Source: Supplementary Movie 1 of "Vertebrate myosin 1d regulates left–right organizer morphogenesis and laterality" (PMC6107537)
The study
The authors disrupt the unconventional myosin gene myo1d in zebrafish, with TALEN mutants and morpholinos, and test what it does in Kupffer's vesicle (KV), the embryo's left-right organizer. The KV is a ciliated, fluid-filled vesicle at the base of the notochord, with a lumen lined by epithelial cells.

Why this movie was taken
It is the reference recording of the KV in a live Tg(dusp6:GFP-MA) embryo with no myo1d mutation or myo1d morpholino listed; a companion movie shows a myo1d morpholino-injected embryo. The transgene labels the membranes of KV cells with GFP (green, the only channel). Single panel, 10 frames, covering the 3- to 8-somite stages. The paper places the 1- to 8-somite stages at about 10-13 h after fertilization. The frame interval, scale and embryo orientation are not stated for this movie, and no clock or scale bar is printed in the two frames seen.

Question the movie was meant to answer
What happens to the size and shape of the KV lumen, and to the cells around it, between the 3- and 8-somite stages?

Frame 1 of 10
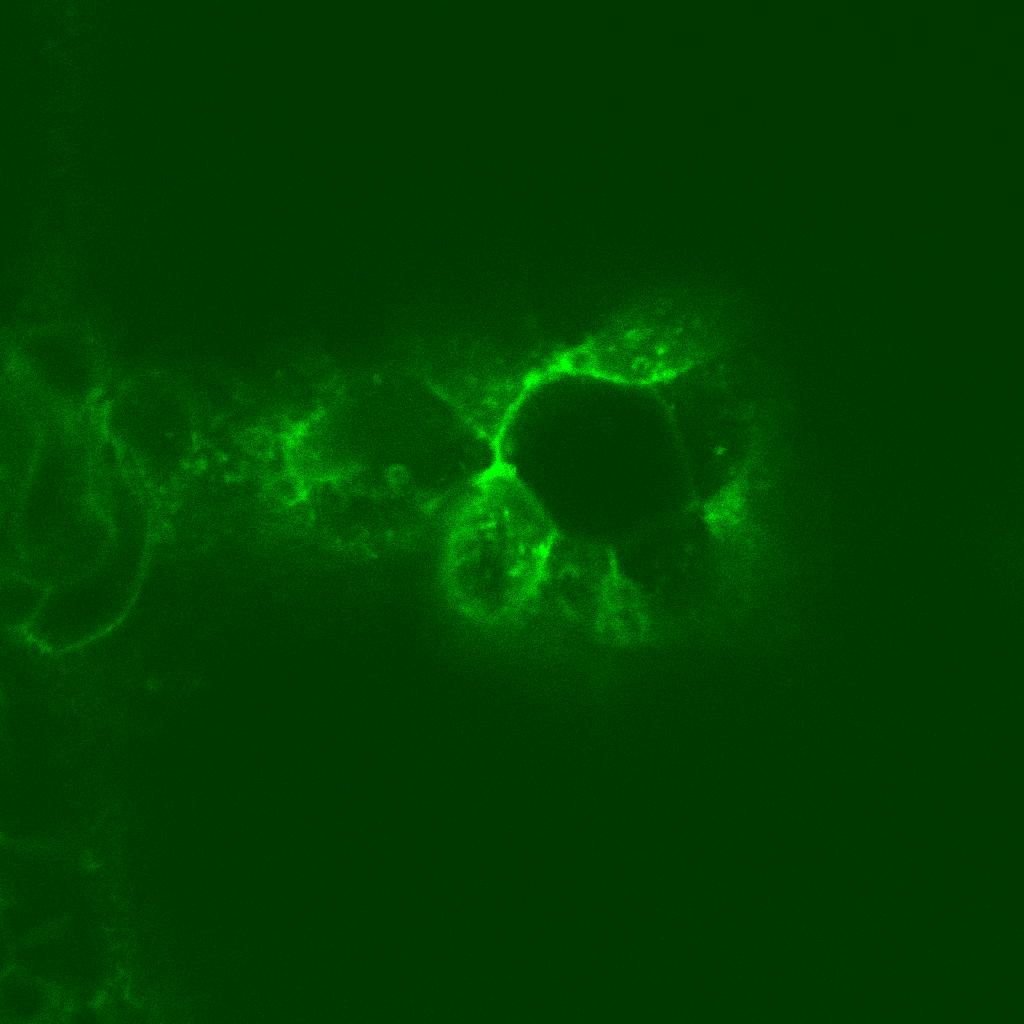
Kupffer's vesicle has already formed a single open lumen, so this recording catches its enlargement rather than its initial opening. The vesicle is a closed epithelial sac whose lining cells turn their apical membranes inward. In work on other embryos, these cells pump chloride through CFTR, water follows by osmosis, and the lumen swells; motile cilia then drive the directional flow that biases left-right gene expression. Lumen size and cell packing both matter for that flow. Myosin 1d, a membrane-binding actin motor, could affect membrane traffic or cell shape here, and this embryo without myo1d disruption sets the normal course.

GFP-MA marks cell membranes and leaves the fluid dark. The lumen is bounded by a thin apical outline that is gently angular, which suggests individual cell faces and junctions still shape it. The lining cells differ in outline: one bulges as a rounded body, another narrows to a stalk at the lumen, and another lies flatter along it. Small labelled rings and puncta inside several cells are probably endosomes or vacuoles, possibly membrane in transit to or from the surface, but a still cannot give direction. Uneven brightness probably reflects differing transgene expression or focal depth. Cilia and flow are not resolved.

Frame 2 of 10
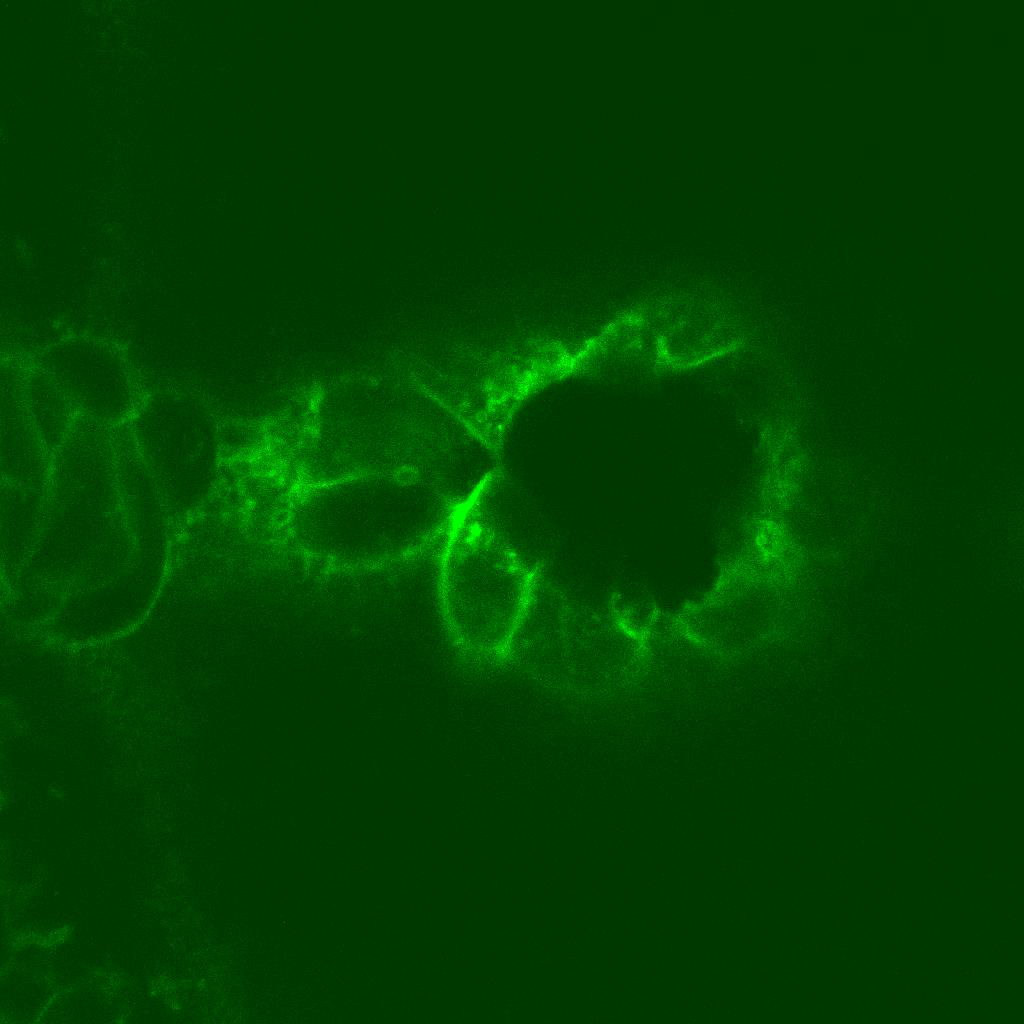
Kupffer's vesicle is enlarging fast: the lumen's cross-section has slightly more than doubled, mostly away from the corner where it meets the labelled cells beside the vesicle, which has hardly moved. Fluid secretion probably drives this, but the lumen may also have gained space by merging. The thin wall that separated it from two dim, puncta-containing compartments on its far side is gone, and open lumen now covers both places. In another wild-type vesicle of this study, at the 3-somite stage, a walled compartment opens into the lumen within minutes. Here no opening is caught, and the compartments may simply be cells that were pushed back or left the plane; neighbouring membranes are also sharper, so area cannot be read directly as volume.

The lining has not stretched into a smooth circle. Its border is now scalloped, as unequal yielding or recently joined spaces would leave it. The rounded cell next to the fixed corner looks narrower and taller, with its labelled puncta gathered toward the lumen; that fits apically directed trafficking, though the plane may differ. Near the former stalked cell, a membrane cup opens toward the lumen. It could be an apical pocket, a vacuole joining the surface, or a cell edge cut obliquely.

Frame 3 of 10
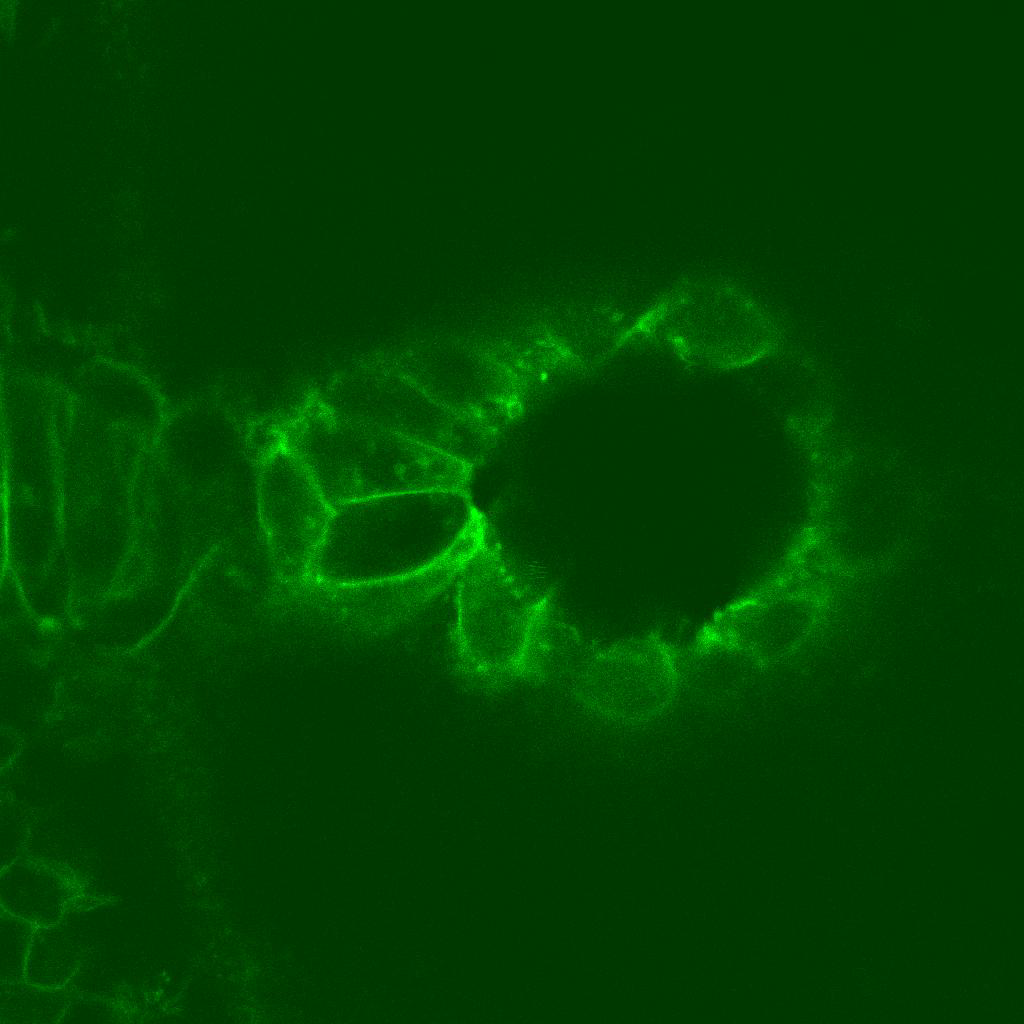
Kupffer's vesicle keeps enlarging, but more slowly: the lumen's cross-section grows by a little over a third, again mostly away from the corner beside the labelled neighbours. Its scalloped border has become rounder, as expected if continuing fluid secretion presses out local irregularities, though a shift in focal plane may contribute.

Cell shape now differs around the vesicle. Cells at the corner are elongated and taper toward the lumen, so several small apical ends pack together, while those on the far side look rounder or flatter. In other embryos, anterior KV cells elongate and posterior ones widen, concentrating cilia anteriorly, and these shape changes can occur even when the lumen fails to grow (PMC5800858). The corner is probably that anterior side, since the stacked cells beyond it resemble notochord.

Labelled puncta line the lumen-facing edge of the wedge-shaped cell, perhaps subapical vesicles. Fine stripes just inside the lumen there may be a beating cilium sampled by the line scan. A rounded cell now lies beside the place of the membrane cup, and only a narrow notch remains between it and the next far-side cell. The cup may have been a cleft between neighbours or a pocket that is flattening out; the plane cannot separate these.

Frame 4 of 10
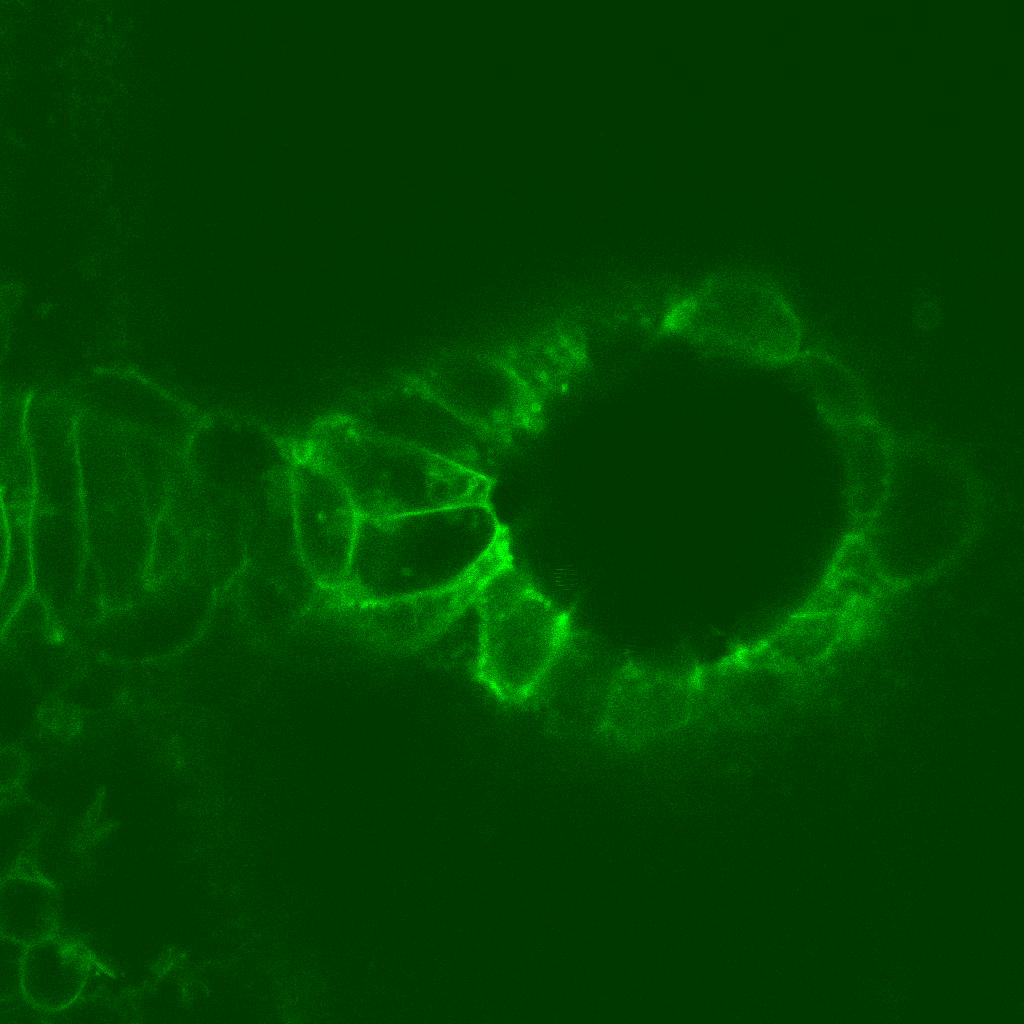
Kupffer's vesicle is still inflating but has slowed again: the lumen's cross-section grows by roughly a fifth. The corner and the notochord-like stack shift together by a similar amount, so that movement is tissue displacement or drift, not local stretching of the lining. The lumen outline is smoother, consistent with fluid pressure balanced by tension in the epithelium, although a small notch between two far-side cells remains.

On the side opposite the corner, thin cells lie along the lumen, and the cell that bulged inward now presents a flatter face. Lining cells there are probably spreading, either stretched by the expanding wall or by changes of their own, although sharper focus also reveals them. Corner cells keep their narrow apical ends, strengthening the regional difference in packing.

The tapered corner cell now holds larger labelled rings near its apex, perhaps vacuoles or endosomes, with no fusion visible. The striped patch persists beside the same wedge-shaped cell, supporting a beating cilium anchored there.

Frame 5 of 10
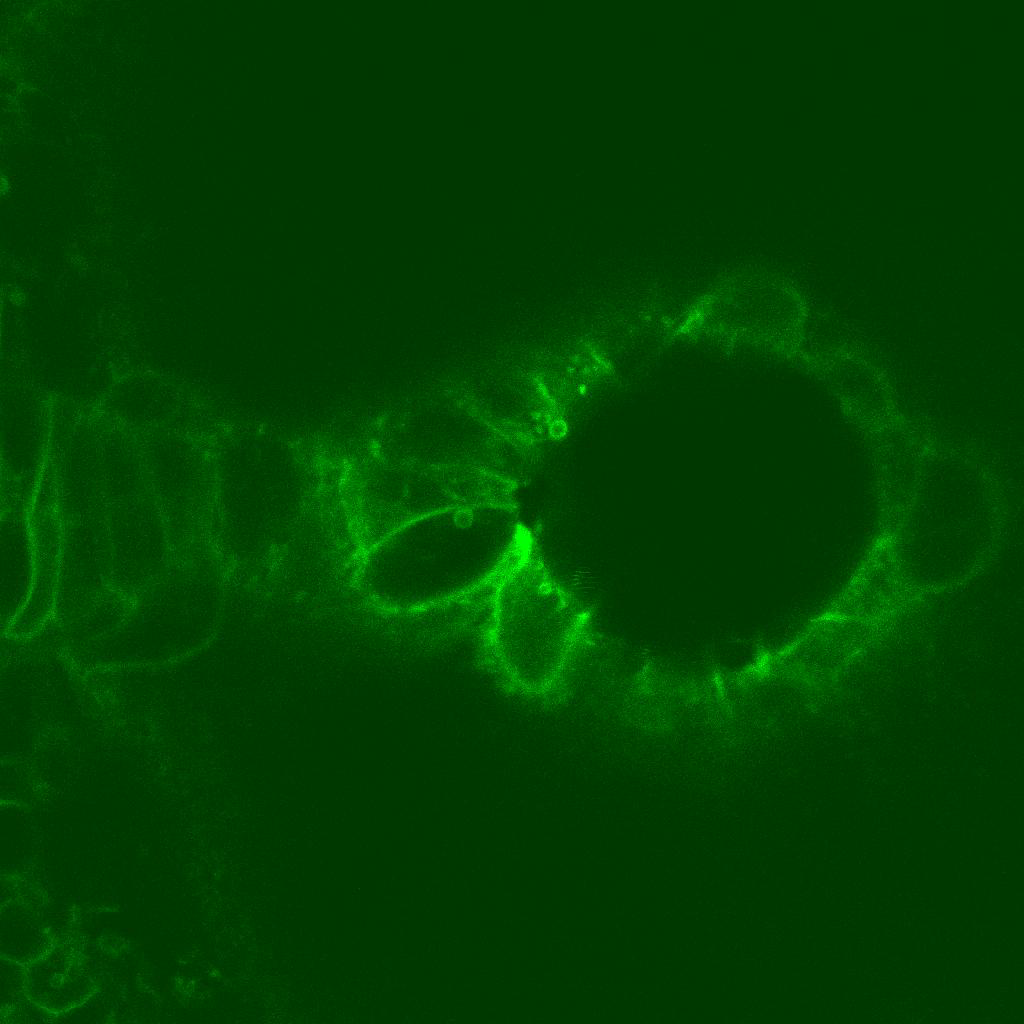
Kupffer's vesicle has nearly stopped growing in this section: the lumen's cross-section is about the same, and its near and far walls, with the notochord-like stack, have shifted together by a similar amount. That is drift or axial movement of the tissue. Fluid entry may now be roughly balanced by leakage and wall tension, although growth out of this plane would be missed.

At the corner, the dark-centred cell, which met the lumen with a broad rounded end, now looks like a longer spindle with a narrow apical tip. Apical narrowing could do this, but its exposed face was already small and has changed little, and its upper neighbour has blurred at the same time, so a different plane through the same cell is at least as likely.

Distinct labelled rings now appear in several corner-side cells, the largest right against the lumen and small ones near the wedge cell's apex. They could be vacuoles bringing membrane and fluid to the lumen, or endosomes leaving it; no fusion is seen. The striped patch moves with the wedge cell, further supporting an anchored cilium.

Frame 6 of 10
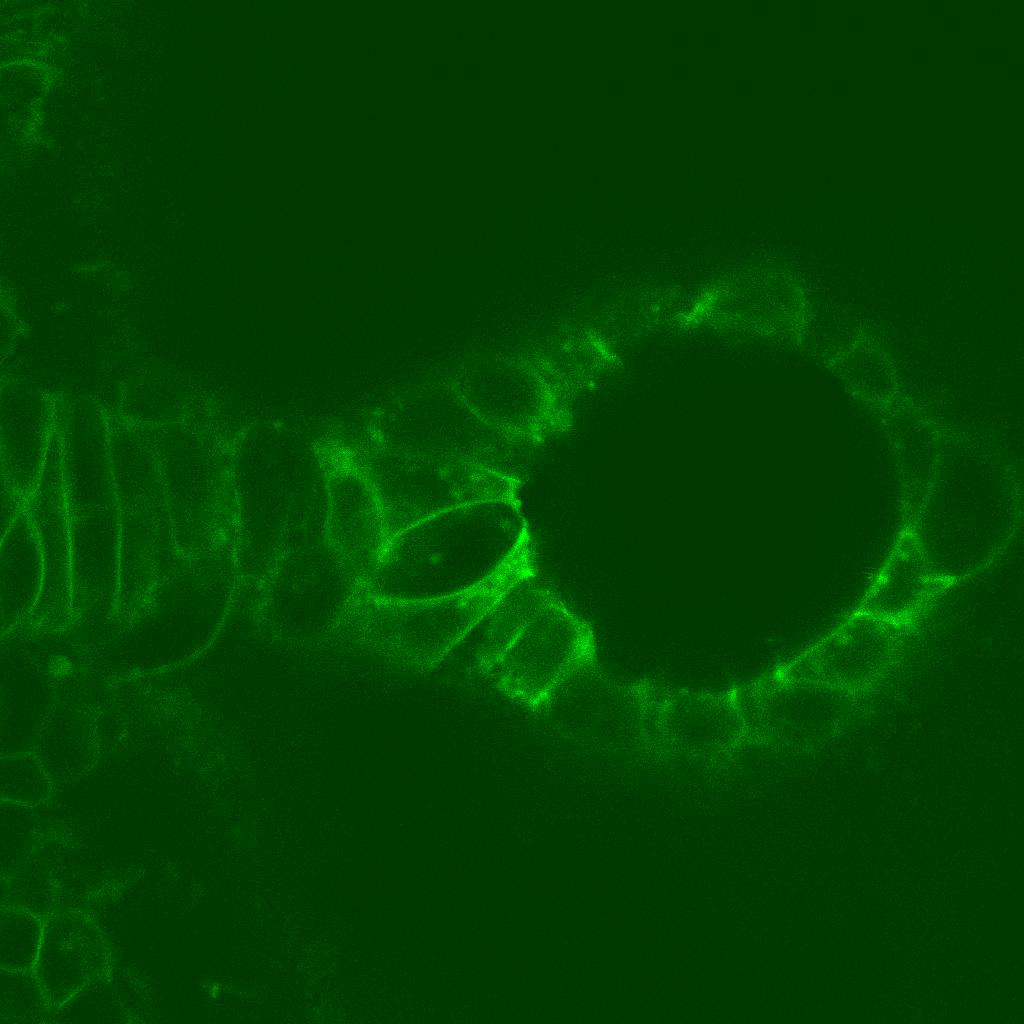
Kupffer's vesicle is inflating again: the lumen's cross-section gains roughly a fifth, so the near-stop in the last note was at most a pause, or growth hidden outside that plane. The corner stays almost still while the far and lateral walls move outward, as expected if fluid pressure stretches a lining that is held more firmly at the corner. The last notch between two far-side cells has gone.

The cells on the far side now present smooth, taut apical faces that join end to end along the lumen, with broad, shallow bodies behind them. At the corner, the spindle cell's apical end looks blunt again, so there is no steady narrowing, but slender cells beside it still converge on the lumen and regional packing persists. The wedge cell looks boxier; many membranes have sharpened, and a different plane could explain both changes.

The largest labelled rings have gone, though a smaller one lies near the spindle cell's apex. They may have fused, shrunk or left the section; no fusion is seen. The wedge cell's striped patch is also missing, while faint stripes beside one far-side cell may mark another beating cilium. A separate short streak lies in the lumen off a neighbouring far-side cell.

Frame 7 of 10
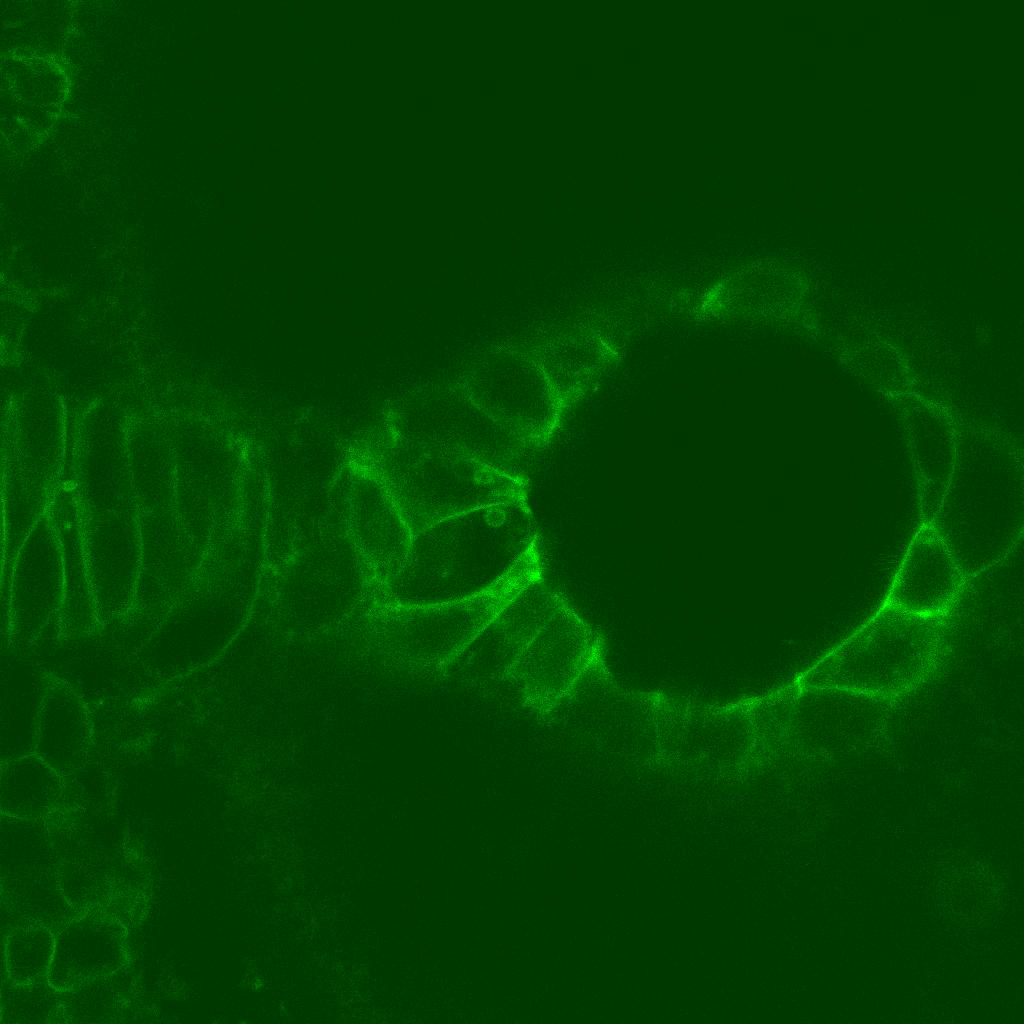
Kupffer's vesicle is still inflating, but slowly: the lumen's cross-section gains roughly a tenth, mostly by its side walls moving apart, leaving it nearly circular. Continued fluid entry against a taut lining would do this. On the far side, one lining cell's apical face has lengthened by about a fifth while its neighbour's has barely changed, so the cells probably share the stretch unequally.

The notochord-like stack has advanced toward the vesicle by more than the corner has moved, and the spindle cell between them is slightly shorter and blunter at its base. Axial tissue may be pressing on the corner cells as the lumen resists, though a focal shift could contribute. Their apical ends remain closely packed.

Small labelled rings are again visible near the lumen in the spindle cell and its upper neighbour, so the earlier disappearance is weak evidence for fusion; vesicles may simply cross the plane or turn over. Faint stripes persist beside the same far-side cell, supporting an anchored, beating cilium.

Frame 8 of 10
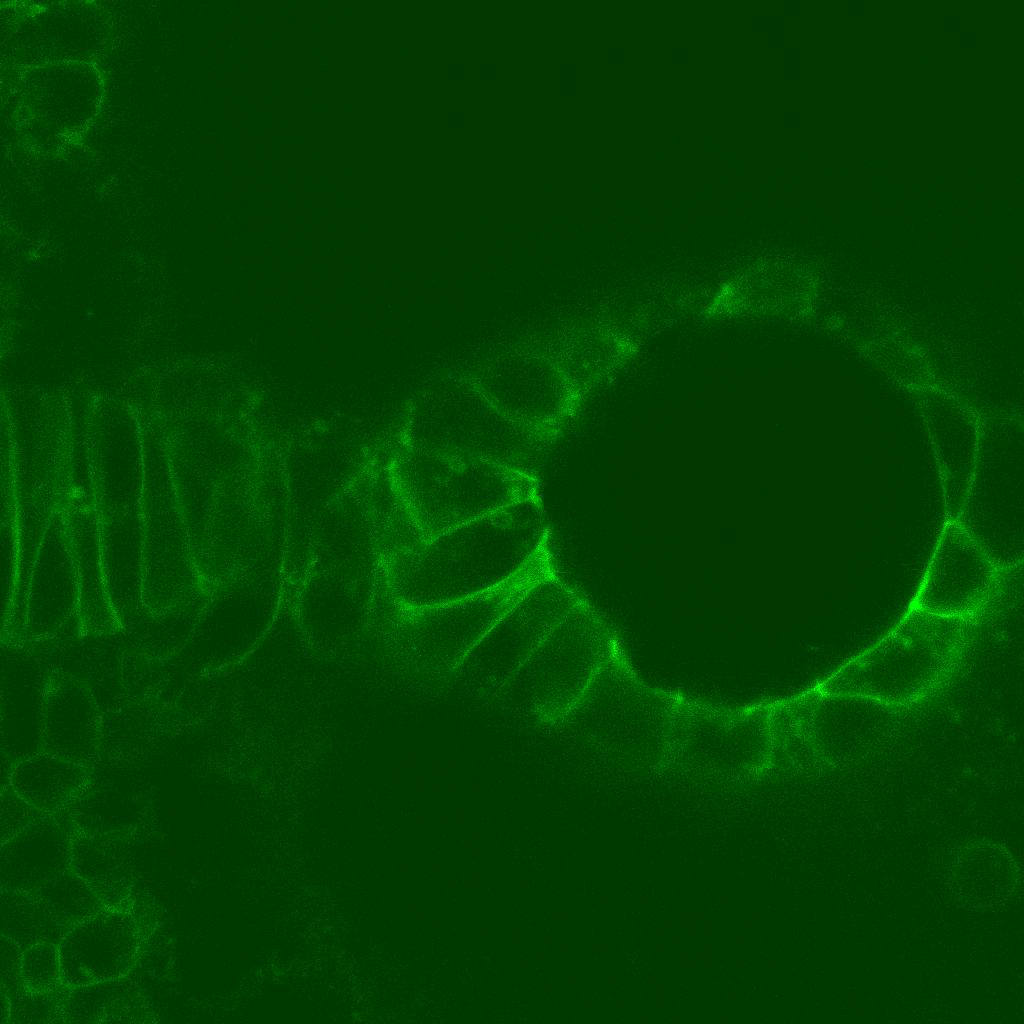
Kupffer's vesicle is close to its plateau in this section: the lumen's cross-section gains only about 5%, and it stays nearly circular. The notochord-like stack, the corner and the far wall all move the same way, so much of the motion is tissue displacement or drift; the far wall outpaces the corner by a little, which accounts for the growth. Fluid entry probably now only slightly exceeds leakage and the resistance of the lining.

Three neighbouring far-side cells lengthen their apical faces by similar small amounts, near the measurement limit, so the unequal stretch in the last note does not persist. One face now bows outward, as pressure would produce. Labelled puncta are clearer just beneath it, perhaps vesicles supplying or retrieving apical membrane.

The spindle cell has not shortened further and the stack is no nearer the corner, which weakens the idea of continuing axial compression. Its upper neighbour has a labelled ring at its narrow apex, without visible fusion. Faint stripes travel with the far wall, again fitting an anchored cilium.

